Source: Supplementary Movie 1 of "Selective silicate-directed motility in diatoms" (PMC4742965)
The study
The authors use the biofilm-forming pennate diatom Seminavis robusta, a single-celled alga that glides by secreting extracellular polymeric substances from its raphe, a long slit in the cell wall. They film and track cells to test whether and how dissolved silicic acid, which diatoms need to build their cell walls, affects movement.

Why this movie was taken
It is part of the basic description of how the cells move. It shows strain F2-31B in a single panel; no silicate-loaded or control bead is mentioned for this movie. Recordings in the study were made on an inverted light microscope. Cells appear bright on a dark background; no stain or marker is described, and the contrast method is not stated. Whether these cells were silicon-starved is also not stated. The printed clock (min:s) runs from 00:00 to 00:56 over 57 frames, about 1 s per frame; playback is accelerated 10 times. Scale bar 50 µm.

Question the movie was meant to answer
How do individual cells move over about a minute, in terms of path, direction, stops and turning?

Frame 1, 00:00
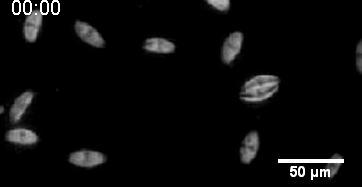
Each Seminavis robusta cell is a single alga inside a rigid two-part silica wall, so it cannot crawl by changing shape. In raphid diatoms generally, adhesive polymers secreted through the raphe stick to the surface, and actin-myosin motors beneath the slit are thought to pull on them, driving the cell along its long axis. Because force can act in either direction, such cells can reverse without turning round. The same wall ties them to dissolved silicic acid, which they need to build new valves at division. With no silicate source mentioned here, this movie probes their basic movement: how far cells travel, and when they stop, reverse or turn.

About a dozen cells lie scattered, mostly singly, with long axes in many directions, so the population shows no shared alignment. Most are tapered and about 25 µm long, with darker patches inside that may mark gaps between plastids or other cell contents. One broader body, about 30 µm long, carries several bright lengthwise lines; it may be two daughter cells still joined after division, or a cell seen in a different orientation. Open space around most cells leaves room to glide, but a single frame cannot show which are moving.

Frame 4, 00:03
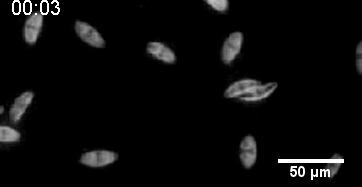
Cells sharing this surface are using their motility in different ways: some glide, some pivot and some stay put. Two nearly horizontal cells glide along their long axes in opposite directions. The lower one covers about 9 µm and the one at the left edge about 14 µm, or roughly 3-5 µm/s averaged over the interval. Opposite headings argue against bulk flow and fit raphe-driven traction in each cell.

The broad body now resolves into two overlapping cells, supporting the joined-pair reading. One slides lengthwise past its partner, stretching their combined length from about 30 to 40 µm. They are probably daughters separating, though their division was not seen; raphes could be pulling on the substratum or on the neighbouring cell.

The upper-middle cell swings about 30° with little net travel, and the lower-right cell also turns while shifting slightly. Uneven adhesion along the raphe could cause such pivoting. Several others barely move, so attachment alone does not mean gliding.

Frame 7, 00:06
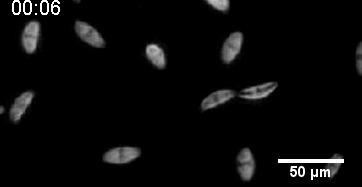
The overlapping pair comes apart because only one member moves. The left cell glides about 20 µm lengthwise, roughly 6-7 µm/s, while its partner holds position. The two end nearly tip to tip, with no clear overlap left. Both are whole, tapered cells, which suits daughters whose walls were already complete. The active cell's raphe probably pulls on the substratum, or at first on its neighbour, while adhesion anchors the other.

The lower horizontal cell keeps its heading, covering about 17 µm and turning only a few degrees, so its traction direction persists. The left-edge cell has left the field. The lower-right cell now glides about 9 µm along its axis, mostly early, then slows; the upper-left corner cell glides about 7 µm. All cells appear frozen from 00:04 to 00:05, more likely a repeated image than a shared stop.

The upper-middle cell swings again, then turns slightly back and looks shorter, probably tipping up on one attached end.

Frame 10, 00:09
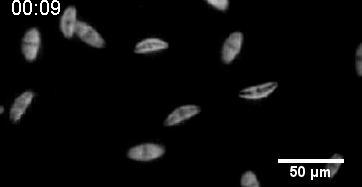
The left member of the former pair keeps gliding after separating, covering about 30 µm at an average of 10 µm/s while its partner stays put. Its speed has risen from 6-7 µm/s; losing contact with its neighbour may have removed drag, though stronger raphe traction would look the same. All cells again look identical from 00:07 to 00:08, so I average across this probable repeated image.

A newcomer glides in beside the upper-left stationary cell, touching or overlapping its end. It edges slightly sideways and continues, while the resident does not budge, suggesting firm anchorage and no stop on contact. The lower horizontal cell holds its heading at about 6 µm/s. The lower-right cell, from here called the bottom cell, resumes gliding, swings about 20° and partly leaves the field, whereas the upper-left corner cell advances about 5 µm, then stops.

The upper-middle cell reorients sharply, then lies nearly horizontal and visibly longer, supporting the earlier tipping interpretation: it probably pivoted on one attached end and settled back.

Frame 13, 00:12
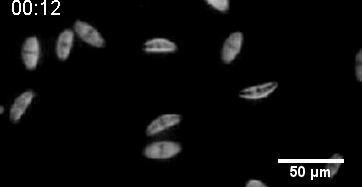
The active member of the former pair keeps its heading but covers only about 16 µm, averaging 5 µm/s, half its earlier speed. The lower horizontal cell, which touches nothing, drops as well, from about 6 to 4 µm/s, so part of this slowing is probably uneven frame timing shared by all cells. The active member falls somewhat more, which may reflect fluctuating raphe traction or grip, but this step cannot separate that from its earlier release from drag. The two come alongside in opposite directions, about 8 µm apart, without visibly deflecting.

The upper-left newcomer glides about 17 µm past the anchored resident and slides clear, so touching neither captured it nor dislodged the resident. The upper-left corner cell waits about a second, then moves 6-7 µm, making its earlier stop a pause. The cell at the right edge also creeps along its axis by about 4 µm, so it is not fixed.

The upper-middle cell switches from pivoting to gliding lengthwise, about 4 µm in the first second, then slower. Lying flat probably brought more of its raphe into contact with the surface; in another raphid diatom, pivoting goes with contact along only one raphe branch and gliding flat with contact along both (PMC13056149). The former pair's other member remains anchored.

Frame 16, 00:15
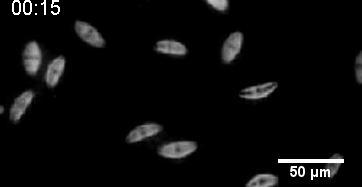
The newcomer glides faster once clear of the anchored resident, covering about 22 µm against 17 µm in the previous three seconds, while the lower horizontal cell, as a reference, does not speed up. Clocks 00:12 and 00:13 look identical, probably another repeated image; the two steps that follow are nearly equal, so the rise comes with separation and is then held. Release from contact drag would fit, and so would stronger traction or better grip. It turns several degrees as it passes the upper-left corner cell, which creeps about 4 µm in the same general direction.

The former pair's active member does the reverse, covering about 16 µm but only about 4 µm of it in the last second, when the lower horizontal cell still moves 5-6 µm. That slowing is therefore its own. The lower horizontal cell covers about 11 µm the other way, so the two pass without reversing.

The upper-middle cell accelerates to about 5 µm/s and turns some 10°. Its straight-edged outline becomes fuller, so it probably rolled about its long axis, changing how its raphe meets the surface. The bottom cell comes further into view, by pivoting or backing up, then stalls. The right-edge cell creeps another 2 µm, while the former pair's other member and the residents remain fixed.

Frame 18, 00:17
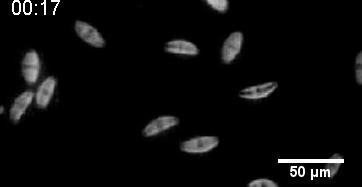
The former pair's active member now reverses without turning round: its long axis stays nearly fixed while it retraces its path for about 13 µm, ending its steady run in the other direction. Traction along its raphe has therefore changed sign, as expected if motors or raphe segments pulling the opposite way take over. The lower horizontal cell travels the same way, covering about 17 µm. The reversal follows close passage of the two cells, but one coincidence cannot show that the encounter triggered it.

The upper-left newcomer glides another 17 µm or so, coming alongside the stationary left-hand cell, while the corner cell advances about 7 µm toward them. All three lie close together, though direct contact is uncertain. These gliders all move farther in the last second than in the first, so uneven frame timing may exaggerate their acceleration. The upper-middle cell continues at about 4 µm/s, and the bottom cell slips partly out of view, then stalls.

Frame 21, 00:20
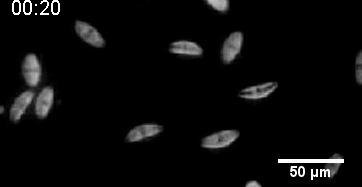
The former pair's active member changes direction a second time, so reversals can come in quick succession. It barely moves for about a second, then backs away for 13 µm at roughly 5-8 µm/s, resuming its original heading without turning round. Its brief forward run thus looks like an excursion between two switches in net raphe traction, probably with opposing motor sets trading dominance and a short stall as they balance. Meanwhile the lower horizontal cell continues the other way for about 16 µm, bending its path as its axis turns some 10°. This makes a shared push or flow an unlikely cause.

The upper-left newcomer slows beside the stationary left-hand cell, advancing about 8 µm in shrinking steps and turning slightly. Contact drag or weakening traction would both fit. The corner cell creeps only 2-3 µm. The upper-middle cell slows to about 1 µm/s, so its earlier burst was not sustained. The bottom cell shows itself a little more, then mostly leaves the field, either gliding back or pivoting.

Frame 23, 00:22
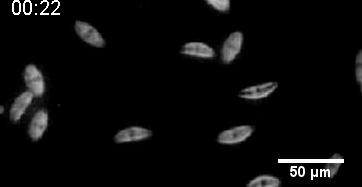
The former pair's active member is reversing again. It covers about 11 µm in its resumed direction, then slips back about 2 µm along its axis without turning round. This is its third switch in roughly six seconds, so neither pulling direction keeps control of its raphe for long. The lower horizontal cell is now far away and still gliding steadily (about 12 µm), so this reversal needs no encounter with it.

The newcomer pulls away from the stationary left-hand cell, gliding about 12 µm and then 7 µm while its axis swings slightly one way and back. Its slowing there was temporary. The corner cell advances about 6 µm, tilts some 15° as its end meets the left-hand cell, then nearly stops. Contact may act as a pivot and brake, though the left-hand cell does not budge.

The upper-middle cell bursts about 7 µm, then slows close to its right-hand neighbour, with no contact visible. The bottom cell now shows its flank lying nearly horizontal, favouring a pivot over simple lengthwise gliding.

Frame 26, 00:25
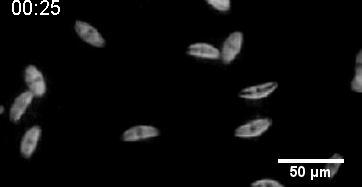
The former pair's active member completes its third reversal, then switches a fourth time. It glides about 9 µm in the first second, then backs up 3-4 µm more slowly, its long axis nearly unchanged. Its heading now flips within a second or two, so opposing raphe forces probably remain closely balanced, with neither winning for long. The lower horizontal cell shows the opposite habit, keeping its heading for another 14 µm or so; direction seems to be controlled within each cell.

The upper-left newcomer glides about 13 µm clear of the left-hand cell, its axis swinging upright and tilting back, while the corner cell stays nearly stalled against that resident. The upper-middle cell creeps about 5 µm until its end appears to meet its right-hand neighbour, which does not budge, again suggesting firm anchorage.

At the right edge, the visible outline lengthens and gains a notch, probably because a second cell is arriving beside the first. The bottom cell slips almost out of view, then partly returns.

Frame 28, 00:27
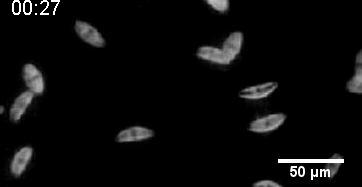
Contact does not stop the upper-middle cell. After meeting its right-hand neighbour, it keeps gliding about 3-4 µm each second until its leading end overlaps the neighbour's lower end, while the neighbour stays put. Raphe traction is evidently still driving it, and the neighbour's adhesion resists the push; the mover probably rides over or under the other cell's tip, though a flat projection cannot show which. Its inner dark gaps also fade, perhaps from a slight roll or tilt as it climbs.

The upper-left newcomer, now free of the left-hand cell, glides about 17 µm at a steady 8-9 µm/s, its path bending slightly with its axis. The corner cell backs off that resident by only about 2 µm. The former pair's active member keeps its latest heading for about 4 µm, then stalls, which fits closely balanced traction. The lower horizontal cell persists at 5-6 µm/s.

At the right edge, the lower outline pushes about 3 µm further into view, supporting a second cell there.

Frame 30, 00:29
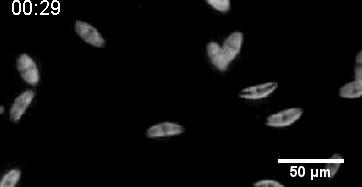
The former pair's active member emerges from its stall into a fifth reversal, gliding about 23 µm back toward its old partner without turning round. One raphe traction direction has evidently won, unlike the brief, weak switches before. The lower horizontal cell covers about 13 µm on its usual heading. Both, like the departing newcomer (about 16 µm), move roughly twice as far in the second step, so uneven frame timing, rather than shared acceleration, is likely.

The upper-middle cell shifts only 2-3 µm, then swings about 45° against its right-hand neighbour, forming a steep V. Its centre hardly moves and the neighbour stays fixed, so contact probably turns raphe thrust into rotation, although a pivot on its own adhesion could look the same.

The corner cell backs about 8 µm off the left-hand resident, opening a gap: contact braked it without trapping it. At the right edge, a distinct second cell now emerges another 6 µm, confirming the earlier suspicion.

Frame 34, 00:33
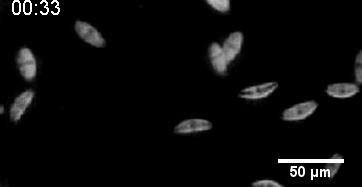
The former pair's active member now holds one direction after several rapid flips: it keeps gliding toward its old partner for about 21 µm over four seconds, its axis nearly unchanged. One raphe traction direction has therefore stayed dominant, so frequent reversal is a phase in this cell rather than a fixed habit. The lower horizontal cell advances another 12 µm the same way.

The newly arrived cell at the right edge travels against them, sliding about 10 µm clear of its upright neighbour, mostly in the middle two seconds, then nearly stopping. It and the lower horizontal cell are converging but have not touched, so contact cannot explain the stall. The newcomer leaves the field at lower left.

The upper-middle cell swings about 15° further and slips 2-3 µm lengthwise, narrowing its V with the unmoving neighbour; residual thrust probably still turns it against that cell. The corner cell backs off another 4-5 µm and rotates more upright, so contact with the left-hand resident left no lasting bond. The resident itself stays fixed.

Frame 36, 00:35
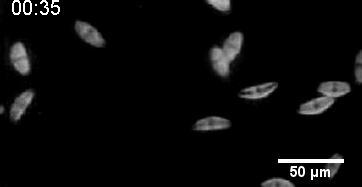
Two cells converging from opposite directions keep gliding until they meet, so approaching another cell does not make either turn back. The lower horizontal cell covers about 13 µm at a steady 6-7 µm/s, and its leading tip meets the flank of the cell that arrived from the right. That cell had already ended its stall, advancing about 2 µm and then 4 µm, so contact cannot have restarted it. Its outline grows broader and more angular, probably from a roll about its long axis that changes how its raphe meets the surface.

The former pair's active member keeps its heading, covering about 9 µm and then 5-6 µm with no reversal. The upper-middle cell slips about 3 µm lengthwise along its unmoving neighbour with little further rotation, so its thrust now yields translation. The corner cell backs another 6-7 µm from the left-hand resident. The bottom cell edges into view, then shifts about 8 µm along its axis, showing that it can glide as well as pivot.

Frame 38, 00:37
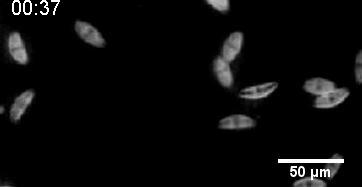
Contact does not stop the two converging cells: they slide past each other in opposite directions, each still driven by its own raphe. The lower horizontal cell covers about 13 µm and the cell from the right about 12 µm, their outlines overlapping in part. Only the latter turns, tilting some 10°, perhaps because contact levers it sideways, though uneven adhesion could do the same.

The bottom cell becomes the fastest glider, covering about 24 µm along its axis, roughly 12 µm/s. This extends its earlier shift into a sustained run. The former pair's active member advances about 19 µm without reversing and begins to pass its anchored old partner across a clear gap. The upper-middle cell slides about 9 µm along its fixed neighbour, now nearly tip to tip with it, so contact again left no lasting bond. The corner cell backs off another 8 µm.

Nearly every mover goes farther in the second step, again suggesting uneven frame timing. A cell edge appears at lower left, possibly the departed newcomer returning.

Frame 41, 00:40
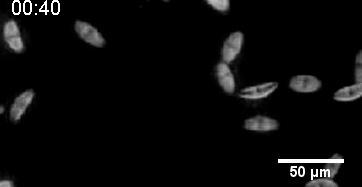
The two cells that met separate cleanly, so contact neither bound them nor reversed either one. The lower horizontal cell keeps a steady 5 µm/s (about 15 µm) until its leading end reaches the upright right-edge cell, which stays put. The cell from the right travels about 11 µm the opposite way, slowest as the two come apart and fastest once clear. Its axis swings back to nearly horizontal, which supports contact having levered it aside, although shifting adhesion remains possible.

The bottom cell ends its run by reversing: it glides about 13 µm along the field edge until its leading half reaches the fixed cell in the lower-right corner, then slips back about 4 µm without turning round. Its net raphe traction probably switched sign. The reversal coincides with this encounter, so contact may have triggered it, but other cells here met neighbours without reversing and one coincidence cannot decide.

The former pair's active member advances about 18 µm to lie opposite its anchored old partner, still unreversed. Its flat-sided outline becomes more symmetrical, suggesting a roll about its long axis while gliding. The corner cell backs off another 10 µm; the upper-middle cell pauses, then slides about 4 µm.

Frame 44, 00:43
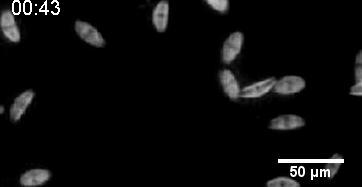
Two gliders converge on the former pair's anchored member, and for the first time that cell visibly shifts. The upper-middle cell slides about 6 µm away from its fixed neighbour until its tip meets one end of the anchored cell. The cell from the right covers about 12 µm and reaches the other end. In the last second the anchored cell swings roughly 10° about its nearly fixed far end, and the arriving cell tilts too. The timing suggests the arriving cell's thrust levers up the struck tip, with adhesion holding elsewhere as a hinge. A small roll or pivot of its own remains possible.

The former pair's active member glides about 20 µm past this cluster without reversing, so the nearby contacts do not halt it. The bottom cell runs about 30 µm along the field edge, showing its earlier slip was no lasting stall. The lower horizontal cell passes the unmoved upright cell at the right edge.

One cell enters from the top; another glides about 28 µm in at lower left, perhaps the departed newcomer, though its identity is unproven.

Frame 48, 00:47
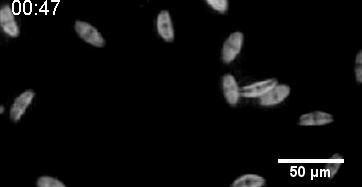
Instead of stopping at the former pair's anchored member, the cell from the right keeps driving and is deflected around it. It slides about 14 µm along that cell's flank and turns some 10-15°, so its raphe thrust becomes a sidelong pass. The anchored cell's struck end stays lifted while its other end now follows by about 2 µm, so its angle returns most of the way and the whole cell lies about 2 µm to the side. Its adhesion therefore yields at both ends rather than holding one as a strict hinge. It is probably being pushed between two neighbours, though slight traction of its own is possible. The upper-middle cell also slips about 4 µm past its other tip while turning more upright.

Free cells show different steering. The former pair's active member runs nearly straight for about 22 µm and the bottom cell for 26 µm, neither reversing. The lower-left cell curves through about 35° with nothing touching it, so turning needs no contact; uneven adhesion along the raphe would suffice. The recent arrival at the top advances, pauses, then advances again while swinging about 20°. The corner cell's retreat fades to a near stop, and the lower horizontal cell leaves the field.

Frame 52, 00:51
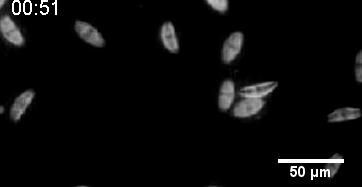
The cell from the right slides clear of most of its overlap with the former pair's anchored member, covering about 20 µm at an average of 5 µm/s. As its pressure moves along that flank, the anchored cell's far tip settles back about 2 µm and the other tip about 1 µm, a turn of only a few degrees, and its outline narrows slightly. That timing fits a cell pushed aside and relaxing on its adhesive, though its own traction is possible. The upper-middle cell swings about 25-30°, almost all between 00:48 and 00:49, opening a gap at the anchored cell's tip before the passing cell comes close. Its own traction or release from that contact probably turned it.

The corner cell, stalled at first, reverses back toward the left-hand resident, gaining speed over about 8 µm and tilting without turning round. Its stall was therefore a switch point in raphe traction, much as in the former pair's active member. That cell now holds its heading for another 22 µm. The recent top arrival glides about 6 µm in the first second and 3 µm in the next, then stops with no neighbour touching it. The bottom and lower-left cells slide out of the field.

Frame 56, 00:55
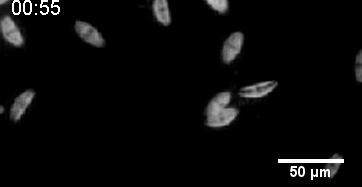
The cell from the right still drives through its contacts and now displaces the upper-middle cell too. It starts slowly, then glides about 20 µm, mostly after 00:52, as it leaves the former pair's anchored member. The upper-middle cell swings from nearly upright by about 30°, almost all from 00:52 to 00:53, and shifts about 10 µm. By 00:55 their outlines overlap in a V. The arriving cell's thrust probably levers its lower end aside and then slides over or under it, though the upper-middle cell's own traction could contribute. As the pressure lifts, the anchored cell first returns almost to its original place. Its far end then moves 1-2 µm back the other way between 00:53 and 00:54, as the last contact parts. That small late shift could be release of strained adhesive or its own traction, so not all its movement need be a push from outside.

The recent top arrival proves its stop was a switch point: it backs out about 20 µm without turning round, fastest in the first second. The former pair's active member leaves at the right edge, unreversed since its fifth reversal. Several others remain fixed, so motility varies between cells and over seconds.

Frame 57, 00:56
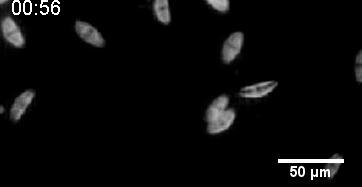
The two overlapping cells now act mainly as mechanical levers on each other, with much of their thrust going into turning. The lower cell of the V, probably the one that came from the right, swings about 15° more upright in one second. Its lower tip drops about 5 µm while its centre moves only about 3 µm. Its partner, probably the upper-middle cell, slips about 3-4 µm along its axis, continuing away from the anchored cell, so the V narrows and the two lie closer to parallel. Opposed raphe traction across the contact would do this, though one cell pivoting on its own adhesion could look similar.

The former pair's anchored member stays still now that both neighbours are clear of it, close to its original angle and about 1 µm from its original place. This fits its earlier shifts being mostly passive, although one quiet second is weak evidence. The corner cell creeps only about 1 µm toward the left-hand resident. Over this minute, cells mostly travelled lengthwise; some reversed without turning round, and turning occurred both with and without contact.

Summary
Each cell is a rigid, silica-walled alga. In raphid diatoms generally, secreted polymers grip the surface and actin-myosin motors beneath the raphe pull along the long axis, so motion can run either way. Here an overlapping pair, probably daughters, separated by 00:06 when one glided off and the other held. The active member ran until about 00:15, reversed five times by 00:29, then kept one heading until it left at the right edge by 00:55. The lower horizontal cell covered roughly 200 µm by 00:40 at about 5 µm/s without reversing. The upper-middle cell pivoted (00:03-00:09), then glided in bursts and swung against its neighbour (00:29). Converging cells slid past each other (00:35-00:40). From 00:43 the cell from the right pushed past the pair's anchored member, which tilted about 8°, shifted about 2 µm and settled back, then formed a V with, probably, the upper-middle cell (00:55-00:56). Several cells stayed fixed throughout.

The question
Partly answered. Gliders mostly follow their long axis along straight or gently curved paths, commonly at 3-10 µm/s (lower horizontal cell, 00:00-00:40). Direction can flip without the cell turning round, with no neighbour touching (active member, 00:17-00:29; corner cell, 00:51) or on reaching a fixed cell (bottom cell, 00:40). Stops may be pauses (corner cell, 00:09-00:12) or precede reversal (00:27-00:29; top cell, 00:51-00:55). Turning occurs by pivoting (00:03-00:09), by curving without contact (00:47) and against neighbours (00:29, 00:56). These match the glide, reverse, pivot and stop states reported for several gliding diatoms including Seminavis (PMC11962607). About a dozen cells, exits from the field, repeated images and uneven frame timing prevent reliable rates of stopping or reversing, and make second-to-second speed changes unsafe unless one cell differs from the others. Motors and silicic acid effects are not tested here.

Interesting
1. Reversals clustered in one cell (00:15-00:29), followed by over 20 s without any. Traction may switch between balanced and one-sided states; in another raphid diatom, reversals are attributed to a tug-of-war between raphe branches and often follow a change in which branches touch the surface (PMC13056149). The sequence is clear; the mechanism is a guess. Test: track many cells for longer, measure run lengths, and image surface contact or perturb myosin.

2. The probable daughters behaved differently: one travelled, while the other stayed attached, looking narrower with bright lengthwise bands. It may lie on another face, with its raphe poorly placed for gliding, but the upper-middle cell showed similar bands while gliding (00:11-00:15), so the bands alone do not mark a non-gliding posture. Confidence is low, since neither division nor raphe position was seen. Test: film divisions and compare sisters' orientation and motility in three dimensions.

3. Contact redirected movers without lasting bonds and shifted the anchored member, which first swung about its far end (00:43), then yielded at that end too, and finished about 1 µm from its original place. Its adhesion may act as a yielding, springy tether, helping set spacing in biofilms. Passive pushing is moderately likely, but a small late shift (00:53-00:54) leaves room for its own traction. Test: push cells with a micropipette, with and without motility inhibitors, while labelling the adhesive polymers.

